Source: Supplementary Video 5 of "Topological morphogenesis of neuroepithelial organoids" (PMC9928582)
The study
The authors grow mouse embryonic stem cells (E14 line) as free-floating aggregates that develop into neuroepithelial organoids in four days, and use 3D imaging, theory and drugs to study how tissue shape and topology arise, with or without retinoic acid added at day 2.

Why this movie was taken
It follows one untreated organoid (no retinoic acid) from day 2 to day 4. It is a computed surface rendering, not raw fluorescence: the organoid was labelled with SiR-actin (100 nM), imaged by light sheet microscopy (z-stacks every 30 min, 3 µm steps, 200 µm depth), and segmented by actin intensity thresholds into triangulated meshes. Transparent magenta is the organoid outer boundary; green is the apical surfaces, which face fluid-filled lumens; each closed green surface defines one epithelial lobule. Single panel. The printed clock runs from 7.5 to 53.5 h, apparently counted from the day 2 treatment time; 93 frames, 0.5 h apart. No scale bar.

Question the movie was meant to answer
How do the number, shape and topology of the apical surfaces, and the outer form of the organoid, change over these two days, if at all?

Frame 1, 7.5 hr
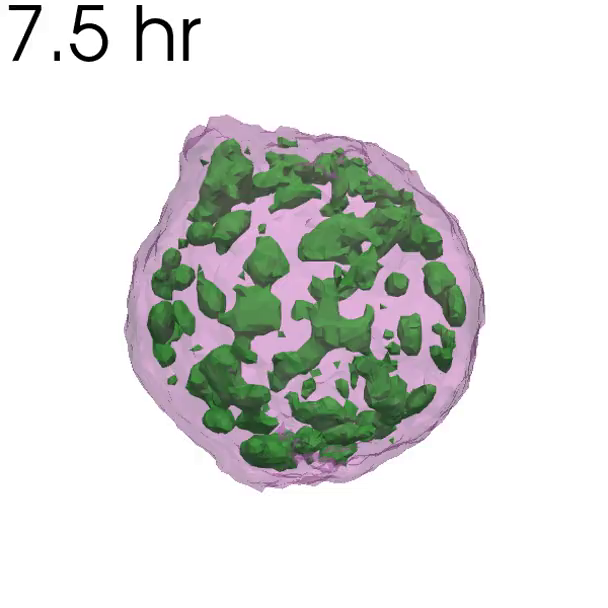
This organoid is a ball of mouse embryonic stem cell progeny becoming neuroepithelium, a sheet of elongated cells with distinct apical and basal ends. In such epithelia, neighbouring cells direct their apical ends, rich in junctional actomyosin, toward a shared fluid-filled lumen. Lumens can enlarge as fluid enters and cells are added, and separate epithelia can join by fusing. SiR-actin marks F-actin, so the segmentation recovers the actin-rich apical surfaces inside the outer tissue boundary. The movie asks whether, without retinoic acid, these surfaces merge, multiply, open up or stay put, and whether the outer form follows.

At 7.5 h the tissue has already polarised, but around many sites rather than one: dozens of apical surfaces lie scattered through a roughly spherical organoid with one blunt corner. Some are small and rounded, as expected of simple lumens surrounded by a few cells. Others are irregular, with arms and necks, which suggests neighbouring lumens that have joined or a surface that is folded, though overlap in depth could mimic connections. A surface-free rim separates them from the outer boundary, consistent with a layer of cell bodies there. The tiniest fragments may be nascent lumens or simply thresholded actin patches.

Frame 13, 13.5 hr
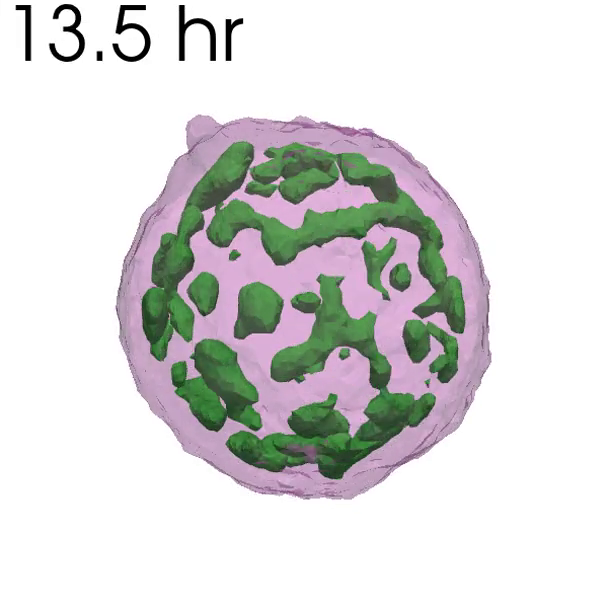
The organoid is reshaping its scattered apical surfaces into longer, connected ones, probably as neighbouring lumens meet and their epithelia fuse. On the upper side, a separate lobule joins the larger mass by about 8.5 h and another is incorporated by 10 h, leaving a continuous band that now curves down one flank. The central branched surface keeps its arms and, by 11 h, sends a new one down to the lower group; the contact persists in projection but is only a thin neck by 13.5 h. Joining is not universal: compact lobules stay isolated, and a Y-shaped lobe beside the band hangs on by thin necks until about 12 h, then comes loose.

These joins do not yet lower the lobule count much: larger separable patches go from about 14 to 17 and back to 13. The big upper mass of 7.5 h first comes apart within an hour or two, and most tiny fragments vanish, so part of the early picture was probably weak SiR-actin signal segmented poorly; few fragments were lasting lumens. The outer form changes little: the organoid widens about 5% and its blunt corner shrinks to a knob.

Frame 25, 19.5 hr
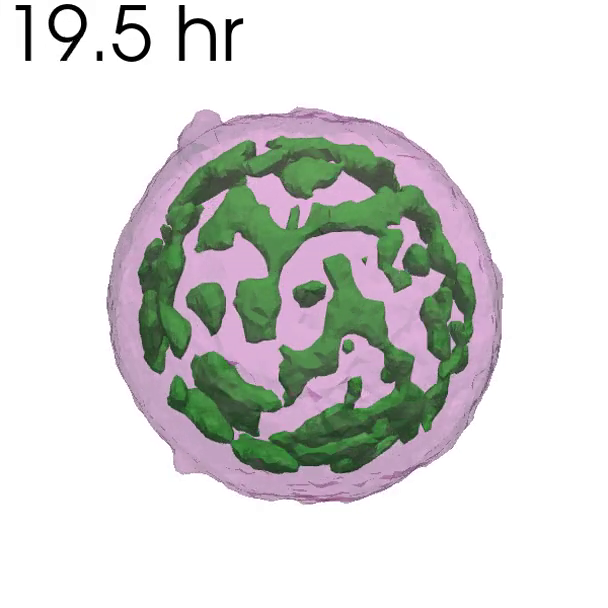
The organoid now links most of its apical surfaces into one network, so lobule number falls while the survivors become more branched. The change is abrupt: larger separable patches drop from about 13 to 5 between 13.5 and 15.5 h, and the largest grows from about a third to over nine tenths of the visible apical area, although depth overlap inflates this and thin necks still break and reform. The clearest single event comes late: the upper band holds a blunt point facing a compact lobule for hours, then a neck bridges them by 19 h. A slow approach followed by quick joining fits two epithelia meeting and opening a shared lumen, although a thin bridge crossing the actin threshold would look similar.

The Y-shaped lobe rejoins the band from about 14 h, so its separation was brief, probably a neck near threshold. Upper fragments and lower lobules consolidate into longer bands, and the central surface's leg, thin at 13.5 h, broadens where it meets the lower group. A few small lobules remain isolated.

The organoid widens by roughly 5% and stays round, with a second small bump; the surface-free rim thickens slightly, perhaps through cell proliferation or elongation.

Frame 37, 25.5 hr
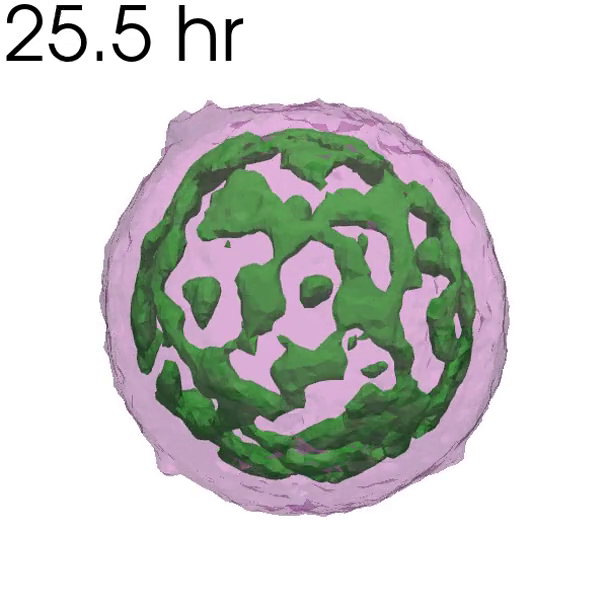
The organoid is now joining already connected apical surfaces to each other, and some joins appear to close loops rather than simply reduce lobule number. The first comes by 20.5 h: the lower lobe of the central surface meets the lower-left lobule, which is itself now continuous with the left flank, so a large window is ringed in projection. This contact then lasts. The central surface also connects sideways with a process from the flank by 21.5 h, while its upward arm bends and meets the upper band by about 22.5 h. If these links are real, the surface gains handles, as expected when an already connected epithelium fuses with itself.

Other connections are labile. The leg hanging from the upper band touches the central surface's lower lobe at 22.5–23.5 h, lets go by 24 h, and ends close to the lower-left band instead. The upper band's own neck opens at about 22 h and is continuous again, thinly, from 24.5 h, and the lower lobe ends barely attached to the central surface. Neck remodelling or a threshold effect could cause these reversals. Two compact lobules stay isolated, so proximity alone does not ensure fusion. The organoid widens by about 4% and stays nearly round, so apical topology changes largely independently of outer form.

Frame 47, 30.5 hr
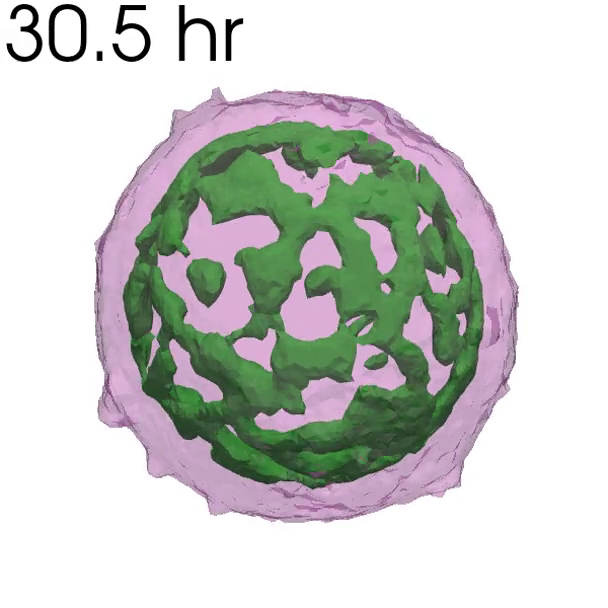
The organoid keeps fusing its lobules into a meshwork, and it takes in one lobule that had long stood alone. The compact lobule inside the central window extends toward the flank process, touches it by about 27 h and remains attached through 30.5 h. That persistence favours a real epithelial fusion over threshold flicker. The descending leg ties into the lower-left band from about 26 h, but this link is still labile: it thins at 29.5 h, is open at 30 h and is back at 30.5 h.

Closing loops now seems as prominent as merging separate lobules. The upper arm meets the left flank by about 29–29.5 h, a small window is enclosed within the flank process from 29 h, and slender strands connect that process to the lower lobe at 30.5 h. These would add handles, but depth overlap could fake some, and the newest strands may not last.

The left compact lobule puts out a short tip toward the left flank at 27–28 h and is tied to it by a single strand at 29.5 h, but that contact is gone by 30 h and the lobule ends isolated. Apical network and outer boundary both widen by about 4%, suggesting coordinated growth; the organoid stays round apart from small bumps.

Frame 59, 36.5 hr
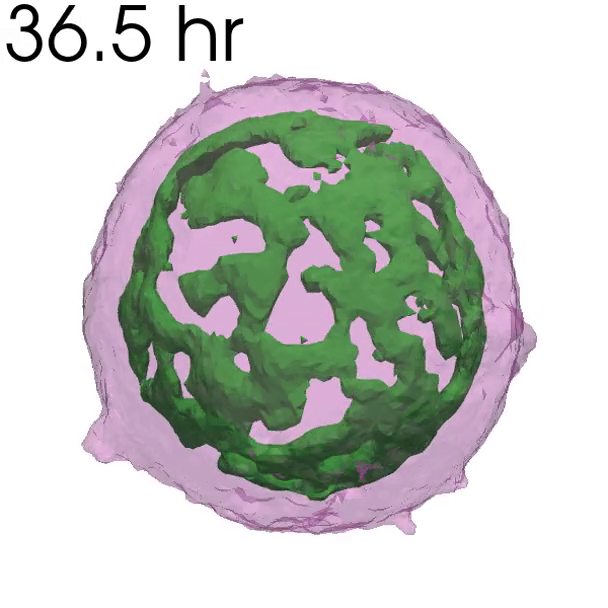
The organoid takes its last conspicuous isolated lobule into the network, but haltingly. The left compact lobule is bridged to the central surface at 32–33 h, hangs by a hair at 33.5 h and is free of it at 34–35 h, when its lower tip instead makes a hair-thin contact with the lower-left band. By 35.5 h it has dropped that contact and rejoined the central surface, and the neck broadens by 36.5 h. The source actin fluorescence shows only faint threads crossing a dark gap that slowly narrows, so the early touches may be threshold effects; the broad late neck is the better evidence of two epithelia meeting. The earlier isolation was a delay, not a lasting inability to fuse.

Other links mature. The slender strands beside the lower lobe give way to a solid neck by 31.5 h. The central leg loses its tie to the lower-left band at 31–32 h, regains it by 32.5 h, then broadens at its base while the adjacent window shrinks. The lower lobe brushes the bottom surface at 33.5 h and is joined to it from about 34.5 h, apparently closing another loop, but the tiny flank window disappears, so handles may be lost as well as gained.

The outer boundary widens about 4%, the network about 2–3%, so the cell layer between them probably thickens. Surface bumps change, but the organoid stays round.

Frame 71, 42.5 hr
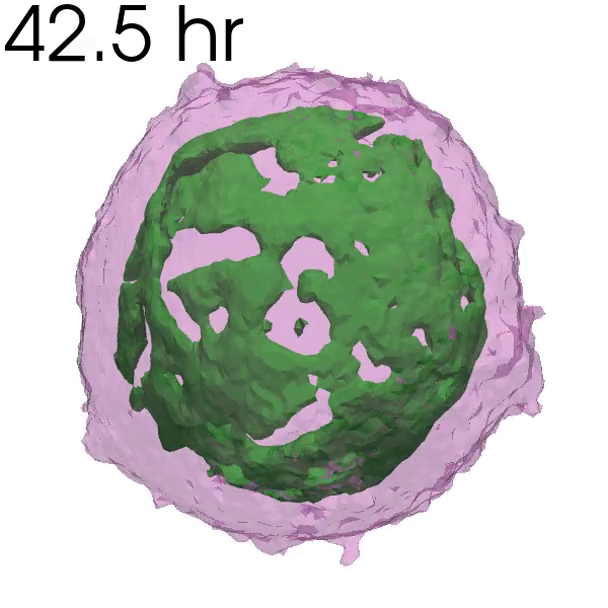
The organoid is turning its apical meshwork into a more continuous, perforated shell, as existing links broaden and the windows between them shrink. On the right flank, most slits narrow or close by about 40.5 h. The small window in the lower lobe dwindles by 38.5 h and is gone by 39.5 h. Each window is probably where tissue passes between joined lumens, so a true closure means that this tissue bridge thins and breaks, removing a handle. Overlapping surfaces or the segmentation filling small gaps could look similar.

New joins still occur: the left lobe's hooked tip extends downward and encloses a small window by 42.5 h. The central window pinches near its middle as the opposing stub approaches, though full closure is unclear. A left-flank strip appears cut from its upper neighbour at 42.5 h, but this could be a neck near threshold.

The outer boundary widens about 3%, the apical network about 1%. The boundary looks rougher, yet the organoid remains round.

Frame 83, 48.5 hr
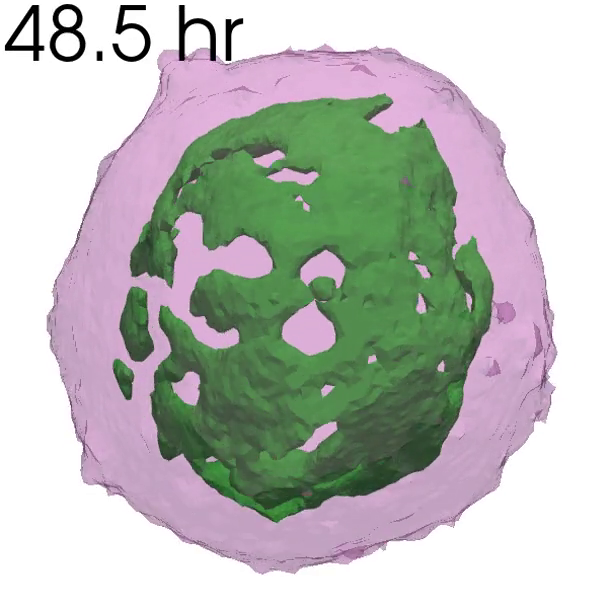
The organoid is now losing apical links along its left flank while continuing to consolidate elsewhere, so lobule number rises again in this projection. The flank strip's upper gap persists and widens, which weakens my earlier reading of a momentary threshold gap. By about 45 h its lower end has split off as a small lobule, and by 46 h the neighbouring flank process has lost its upper attachment, opening the large window it helped enclose. The source actin fluorescence shows a dark cleft above a discrete strip, but also faint, grainy signal around it, and this flank is the dimmest and fading; necks may be pinching off, or dim continuous surface may be dropping below threshold.

Toward the centre, the opposing stub bridges the window by 44 h, dividing it in two, though the join is very thin at 48.5 h. The left lobe's small window closes by about 46 h and the lower cleft shortens, while a new lower-left window opens.

The outer boundary appears to widen about 7% in mean diameter, but more than half of this comes in a jump of about 4% between 43 and 44.5 h, just as its roughness disappears. The fluorescence outline grows only about 1% then, so the jump, and the sudden rim thickening with it, mainly reflects a change in segmentation; real growth continues more gradually.

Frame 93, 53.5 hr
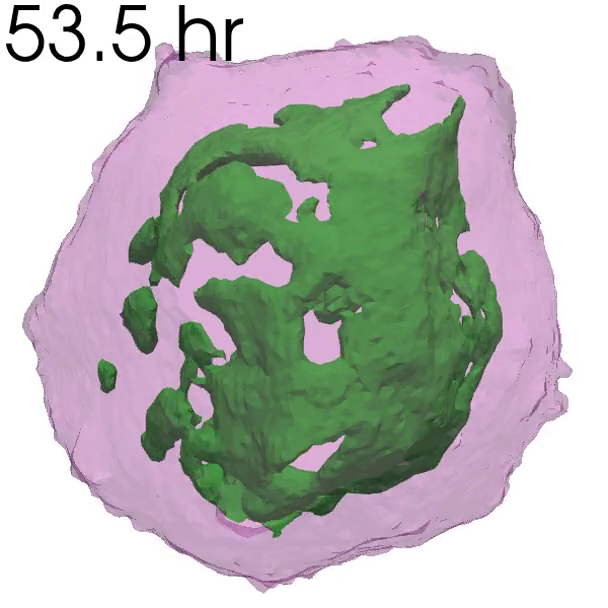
The organoid ends with one large, perforated apical network and a few separate lobules, still remodelling in both directions. In the centre, the upper of the paired windows narrows by 51 h and appears closed from 53 h, while most small right-flank and lower windows disappear by about 51–52 h, consistent with tissue bridges retracting between joined lumens. The window between the topmost arc and the upper band instead enlarges, and the left flank frays into narrow necks; its brief strand-like contact at about 52 h closes the large left window for one frame and does not last.

The detached flank strip shortens and rounds, as does its smaller neighbour, which shifts outward with the boundary. Having stayed separate since about 45 h, they may be distinct lobules, although dimming actin on this flank leaves loss below threshold open.

The outer boundary widens about 4% in mean diameter, more (7%) across the frayed flank, so the organoid becomes slightly elongated and more angular. Over the two days, untreated tissue mainly fused many lumens into a looped network, with far less change in outer form.

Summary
In this untreated organoid, neuroepithelial cells point their actin-rich apical ends toward shared lumens. Neighbouring lumens seem to join as their epithelia meet and fuse. At 7.5 h the tissue holds dozens of scattered apical surfaces. Joins begin at once, but the number in view falls sharply only between about 13.5 and 15.5 h, when most visible patches become linked, if tenuously, into one branched network. From about 20.5 to 35 h, contacts between already connected parts appear to close loops, which would give the surface handles. Lobules that had long stood alone join at about 27 h and 35.5 h. Many necks break and reform before they last.

From 36.5 to 42.5 h, links broaden and windows shrink, turning the meshwork into a perforated shell. A closing window probably means that a tissue bridge between lumens has retracted, removing a handle. From about 42.5 h the left flank loses links and releases small lobules, while windows elsewhere keep closing. Mean outer diameter grows by about 44% over the movie and the apical network's outline by about 30%, so the surrounding cell layer thickens. Part of that outer growth, a jump at 43–44.5 h, is a segmentation change.

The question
The movie answers partly. Lobule number clearly falls, from dozens at 7.5 h to one dominant network with a few small pieces by 42.5 h, then rises slightly by 53.5 h. Shape changes from rounded or irregular patches to branched bands (19.5 h), a meshwork (30.5 h) and a perforated shell (42.5 h). A perforated apical shell is also what the authors' fixed, PODXL-stained untreated organoid shows at day 4. Topology changes too: loops appear to form mostly between 20.5 and 35 h, and many windows later close. Handle counts cannot be read from one projection, since overlap, thresholds and limited imaging depth interfere. The outer form enlarges and stays roughly round until about 48.5 h, then becomes angular and slightly elongated, without visible holes or splitting. The companion retinoic-acid-treated organoid instead keeps several branched, separate apical surfaces and develops a lobed outer form.

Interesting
First, the surface-free rim grows from about 13% to 22% of the organoid's radius, gradually through the movie apart from the segmentation jump. Cells may elongate, stratify or accumulate by division. I am confident of the thickening, less so of its size or cause. Membrane and nuclear labels with division tracking would separate these.

Second, fragmentation concentrates on the left flank, while the rest consolidates. Lumens may pinch off locally as tissue grows around them. I am unsure, since SiR-actin there is the dimmest and fades, which could break a continuous surface and exaggerate the rim. ZO-1 or aPKC staining, or a lumen tracer, would test continuity.

Third, close lobules wait many hours before joining, and one is bridged at 32–33 h, separates, then joins by 35.5 h. Intervening cells or matrix may have to clear first. In other systems the driver differs: pressure brings lumens together in MDCK and pancreatic spheres, cell motion in epiblasts [PMC12238380]. This is tentative, since the source fluorescence shows only faint threads at the first touch. Imaging junction and laminin reporters at minute intervals, with myosin inhibition and osmotic changes, could reveal the limiting step.

